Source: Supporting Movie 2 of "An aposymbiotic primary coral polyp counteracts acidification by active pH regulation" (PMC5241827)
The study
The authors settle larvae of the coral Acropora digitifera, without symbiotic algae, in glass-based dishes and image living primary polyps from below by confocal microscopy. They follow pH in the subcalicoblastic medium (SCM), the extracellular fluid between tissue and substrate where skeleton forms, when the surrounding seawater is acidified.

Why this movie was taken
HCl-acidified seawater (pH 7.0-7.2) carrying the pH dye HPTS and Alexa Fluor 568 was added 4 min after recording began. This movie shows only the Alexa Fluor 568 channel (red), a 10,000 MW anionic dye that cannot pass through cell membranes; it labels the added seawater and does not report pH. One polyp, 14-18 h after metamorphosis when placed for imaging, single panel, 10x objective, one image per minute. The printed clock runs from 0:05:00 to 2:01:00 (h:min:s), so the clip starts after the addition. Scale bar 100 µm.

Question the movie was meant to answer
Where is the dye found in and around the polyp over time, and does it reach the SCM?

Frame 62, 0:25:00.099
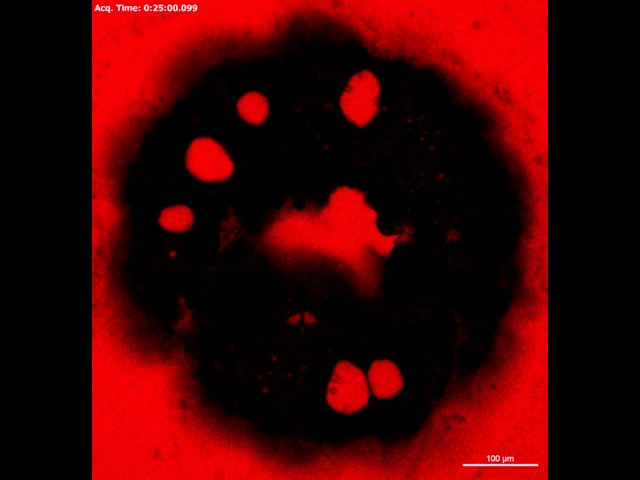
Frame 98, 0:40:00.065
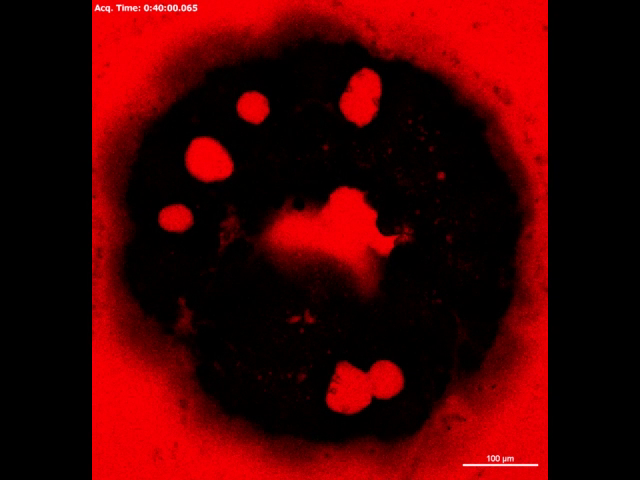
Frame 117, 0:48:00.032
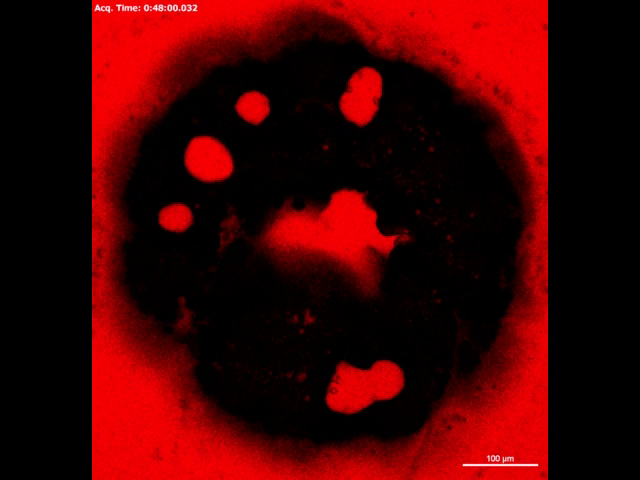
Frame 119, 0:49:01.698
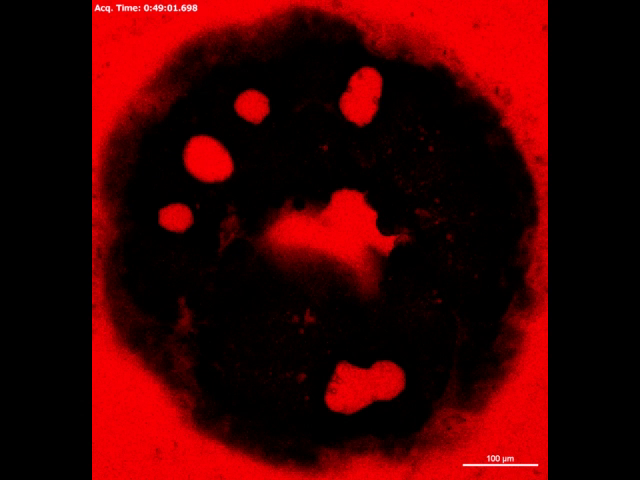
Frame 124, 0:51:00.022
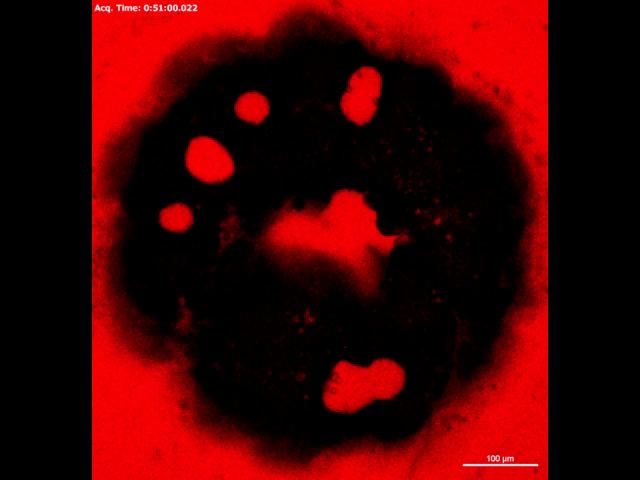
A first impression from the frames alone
Small basal fluid pockets fade or break up while the largest pool and its neighbour grow. Seen: the small paired pockets below the central region fill with the dye together with the main pools and are still distinct at about 25-31 min. They then shrink into fragments by about 34-48 min and end as a few dots. A dim patch near the right flank also fades over a similar period. The notes measure the largest upper-left pool growing by about 40% and its upper neighbour by about 30%. The notes track the large pools but do not explain this loss of small ones. Established: in other epithelia, such as the early mouse embryo, small fluid pockets can empty into larger ones by pressure-driven coarsening. Inference: young SCM may coarsen in the same way, with small pools squeezed shut as cells re-adhere and larger ones surviving to become skeletal sites. The upper two-lobed pool is an exception because it shrinks despite its size, so adhesion or local pumping must also matter.

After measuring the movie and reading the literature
Under one young coral, small fluid pockets closed
Under one acid-treated young coral, all five small fluid pockets that were measured shrank away while four of five large pools grew, and an untreated polyp followed for hours showed the same size trend, but a second acid-treated polyp gave no consistent trend and the cause is untested.

The first reader saw small pockets of calcifying fluid disappear under a coral polyp while large pools swelled, and suggested coarsening, small pockets closing as larger ones survive. Three things limit any answer: no volumes were imaged, no one altered tension or pumping, and the second acid-treated polyp does not repeat the pattern.

The observation itself holds. The pair falls from 107 px to 20 px by 48 min and later to nothing, while the largest pool grows 33% and its neighbour 25%. The second dye agrees. Of ten pockets boxed, all five small ones are lost and four of five large ones grow; the two-lobed pool shrinks. The pair thins into stars and dots, with no crystal outline. It was steady for the first six minutes, so in this polyp the loss followed the acid, and an effect of acid cannot be ruled out from it alone.

The untreated polyp helps. Its pools halve in number in 4-5 h as their total area more than doubles. With merging pools left out, larger pools grew in 20 of 22, 13 of 16 and 13 of 13 cases in the second, third and fourth hours, and smaller ones in 8 of 22, 4 of 16 and 5 of 13. These are the same pools followed on. The first hour is weaker, and two rank correlations in later hours miss significance. The dividing size rises from 21 to about 106 px over three hours, then levels. Of 18 vanished pockets 17 stayed gone.

The mechanism is untested. Rapid exchange between neighbours would make their areas change in opposite directions; they do not, although the test finds an added exchange of a few px. A slow steady transfer would escape it, but small pockets lose too little to pay for more than about 12-26% of the growth. I infer fluid gain in all pools and local closure of small ones. In the second acid-treated polyp large pools collapse within minutes, and the size trend is positive, absent or negative depending on threshold.

The source paper displays the control polyp in Figure 1e but reports only that pools give way to crystals; Fig. S1 adds nothing on size. A sister paper found that small pockets contract and recover while large ones persist. Size-dependent lumen fate is known from theory. In seven searches I found no measurement of it in coral. It is a new case of a known kind, resting mainly on one polyp.

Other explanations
1. Pressure-driven exchange, small pools emptying into large ones (about 15%). For: the control's size dependence and rising crossover size, as coarsening predicts. Against: 10-min area changes of nearest neighbours are not anticorrelated (mean r 0.03, p 0.68, 29 pools). The test was calibrated by adding fluctuating exchange: 2.3 px per 10 min was detected in 6 of 8 trials and 4.7 px in 8 of 8. It is blind to slow steady transfer, because trends are removed. Neighbour size has no significant effect (nearest to it p=0.06 and 0.08, at 60-120 min). With merging pools excluded, shrinkers lose 289, 262, 407, 240 px against gains of 2161, 2217, 1549, 1647, so area transfer could pay for at most about 12-26% of growth. In the main polyp the pair (about 190 px) cannot supply about 1600 px.
2. Contraction or discharge independent of size (about 20% for the small pair; fits the sudden Video 4 collapses). For: pools of 1300-2600 px collapse within minutes there; contraction of small SCM pockets is published. Against: the pair shrinks over tens of minutes and does not recover by 2 h.
3. Acid effect on this polyp (about 5% as main cause, but not excluded). For: the pair is steady until about 6 min and its loss follows the acid added at 4 min. Against: small pockets also vanish in the unacidified polyp.
4. Crystal replacement (about 5%). For: crystals appear in control pools after some hours. Against: no crystal outline in the shrinking pair.
5. Local lift from the focal plane (about 5%). Against: both dyes, star-shaped break-up, unchanged neighbouring pools. Not excluded.

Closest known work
Nearest: PMC5627507 (opened by keyword passages; A. digitifera primary polyps, calcein). Small SCM pockets about 10 um wide contract and recover; large ones did not disappear even after several hours; SCM is later replaced by crystals. Same species, same compartment, same small/large contrast. What is left as new: lasting loss of small pockets while larger pools grow, fusion, and a measured dependence of growth on size in one control polyp.
PMC8445475 (opened by keyword passages; theory of lumen coarsening): size-dependent fate, and coalescence under ion pumping. Differs: embryos and theory; no coral in the passages returned.
PMC5241827 (opened): source paper.
PMC3103511 (abstract opening in search only): SCM pH in Stylophora. PMC10690596 (abstract in search only): epithelial domes.

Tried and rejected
Bleaching, display scaling, whole-field focus loss and repeated frames as causes. Crystal replacement of the pair. Rapid neighbour exchange, with a calibrated test. Position as a confound. Size order in Video 4: sign depends on threshold, and HPTS dims as pH falls, so no conclusion. Withdrawn: that the pair was shrinking before the acid. Loss/gain totals of a check may include absorbing pools and are replaced by a check. A check ran out of memory after the control movie; Videos 3 and 4 were then measured with boxes and Video 4 also by segmentation.

